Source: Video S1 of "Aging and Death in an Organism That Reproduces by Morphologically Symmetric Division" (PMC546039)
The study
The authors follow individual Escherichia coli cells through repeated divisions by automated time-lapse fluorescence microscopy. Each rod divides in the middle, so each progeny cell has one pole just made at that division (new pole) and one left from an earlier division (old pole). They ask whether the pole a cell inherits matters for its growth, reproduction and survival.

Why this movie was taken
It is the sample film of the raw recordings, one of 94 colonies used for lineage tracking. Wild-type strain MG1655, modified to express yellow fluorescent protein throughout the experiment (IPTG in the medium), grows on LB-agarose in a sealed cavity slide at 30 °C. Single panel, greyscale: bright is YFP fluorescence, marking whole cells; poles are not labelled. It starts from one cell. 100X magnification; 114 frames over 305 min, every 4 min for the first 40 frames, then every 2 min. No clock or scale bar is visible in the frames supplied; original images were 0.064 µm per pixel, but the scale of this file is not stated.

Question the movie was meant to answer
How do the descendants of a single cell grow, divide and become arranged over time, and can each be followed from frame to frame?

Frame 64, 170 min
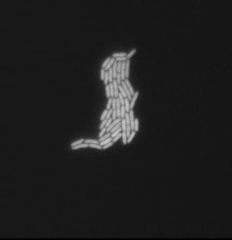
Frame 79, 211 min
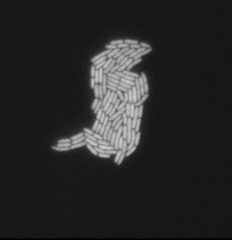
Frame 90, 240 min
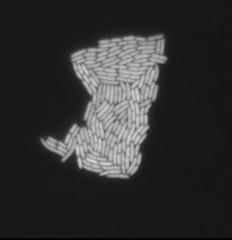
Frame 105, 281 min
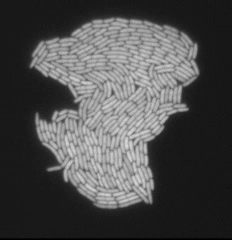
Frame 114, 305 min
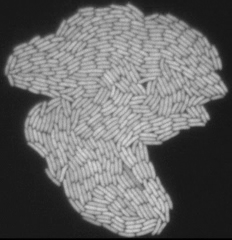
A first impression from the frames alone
One cell keeps elongating without a visible septum while its YFP dims. Frames: a rod stays undivided from about frame 98, is slightly dim by about 102-105, and at 114 is more than twice a typical neighbour's length at about three quarters of their brightness, while neighbours divide. Its growth stays close to the colony pace. Inference: division is blocked or delayed while growth continues, and YFP synthesis lags volume growth, so dilution fits better than gross leakage. Spontaneous SOS (SulA inhibiting FtsZ) is a known route but is not shown here. Alternatives are a slow leak, a cell pushed slightly out of focus, or two cells with an unresolved septum. It matters because this could be a rare failing cell whose pole age can be traced in the same movie.

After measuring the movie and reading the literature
A dimming cell grows on but divides late
In a growing colony of E. coli, one cell kept lengthening at the colony's pace for about 47 minutes without dividing, well after its sister had divided, and its fluorescent protein thinned out without an overall loss, starting before the division was overdue.

This is one cell in one film, with no reporter of cause; what follows is a description plus a limited inference.

Near the right flank of the lower lobe a rod stands out in the last frame: about twice its neighbours' length and clearly dimmer. I followed it in every frame from 92 and back to its birth at about frame 90, where the mother's septum deepens and leaves two equal daughters.

Its midline grows from 8.3 px at frame 92 to 33.1 at 114; from frame 98 the rate equals the colony's, and growth is exponential. Its sister divides at about frames 105-107, but this cell shows no constriction: in 9 of 9 tested frames the central dip is 4.9 grey levels or less, against 13-28 in the mother. It is only about 1.4 times the mother's division length and the film then ends, so division is late, not shown to be permanently blocked.

The supplied times mislead. Growth per frame halves at frame 40, matching the source's change from 4 to 2 min, so the cell is about 47 min old at the end, in a colony doubling every 29 min.

Corrected for neighbours' blur, its brightness relative to local cells falls from 0.93 at frame 92 to 0.77 at 104 and 0.62 at 114. The sister, measured in the same way, stays at 0.88-0.95 in 8 of 8 frames up to 104. The two part at about frames 96-100, before division was due, so extra length did not start the dimming. Total YFP still rises 1.4-1.5-fold while length rises 2.2-fold. Dilution with low net accumulation fits; gross leakage does not, and a small leak remains possible.

Several results count against a deeper link. The cell is about 2.8 SD dim, near what the lowest of 462 segments could be by chance. It is not among the five dimmest at frames 98 or 106. Length and brightness show no consistent relation across the colony, and the other four of the five dimmest segments at 114 are short. A cruder total gave less dilution. Replication arrest predicts slowed growth, not seen. SOS is untested. Pole age seems ordinary, tentatively.

The nearest opened paper shows late division without growth cost after repairable DNA breaks; filamentous cycles in YFP strains are also known. The source paper's three figures plot averages or a scheme, and its sixteen dead cells stopped growing, unlike this one. What is left as new is the order of events in a single cell.

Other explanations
1) Two cells with an unresolved septum, about 5%: against, 0 of 9 tested frames show a dip above 4.9 grey levels; mother 13-28.
2) Out of focus, tilted or overlain, about 7%: against, a smooth 23-frame trend, in-focus neighbours, valley spacing about 4.5 px like neighbours', sister flat. For it: the lower end is the dimmer half in most frames and could be tilted.
3) Slow leak, about 10%: gross leakage is out because total YFP rises; a small leak is not excluded.
4) Chance overlap of ordinary expression noise with an ordinary late division, about 45% as regards the link (not exclusive of the best reading). For it: 143 is about 2.8 SD below the median of 180, near what the lowest of 462 would show; it is not among the five dimmest at 98 or 106; no consistent colony-wide relation.
5) SOS/SulA division block: known route, no reporter, untested.
6) Replication arrest with genome dilution: predicts sub-exponential growth, whereas growth is exponential; but linear against exponential YFP accumulation was undecided.
7) Extreme pole age: by-eye tracing suggests its older pole formed near frame 61, only about two divisions back; tentative and against an aging account.

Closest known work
Nearest: PMC6959608 (opened, passages): repairable DNA breaks delay completion of E. coli division with no detectable growth cost; breaks are estimated in about 20% of normal cycles. Same: late division at normal growth pace. Differs: engineered break, population averages, modest mean length change, no dimming reporter in the passages read.
PMC11666246 (opened, passages): cells with replication arrested grow sub-exponentially as the genome is diluted. Differs: engineered arrest; growth here is exponential.
PMC5369309 (opened, passages): mother-machine records of length and constitutive YFP, with rules to exclude filamentous cycles. Same: spontaneous filamentous cycles in YFP strains. Differs: no link to dimming described in passages read.
PMC2994835 and PMC11578582 (openings only): heterogeneous SOS gene expression; fewer gene products and slower elongation in old daughters.
Left as new: only the order in one cell, dimming before the missed division, at undiminished growth.

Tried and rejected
Strict ridge segmentation breaks the dim cell into pieces, so length comes from hand-set ends checked against a looser threshold. Linear against exponential rise of total YFP, as a test of fixed gene dose, is undecided and slightly favours exponential (squared errors 4.4-4.7 against 3.5-4.1). The strip sum in a check gave a total rising almost as fast as length (0.0645 per frame); it includes neighbours' light, so ridge intensity times length was used instead, with the floor varied from 0 to 40. If the strip sum were right, dilution would be milder. Unequal birth was suspected and not supported (equal gap-to-gap lengths at frame 94). Dimness from birth, as in my first draft, was dropped after the sister control. My earlier median of 172 was a misread percentile; it is 180. Literature searches for spontaneous filamentation found nothing closer, which is weak evidence.

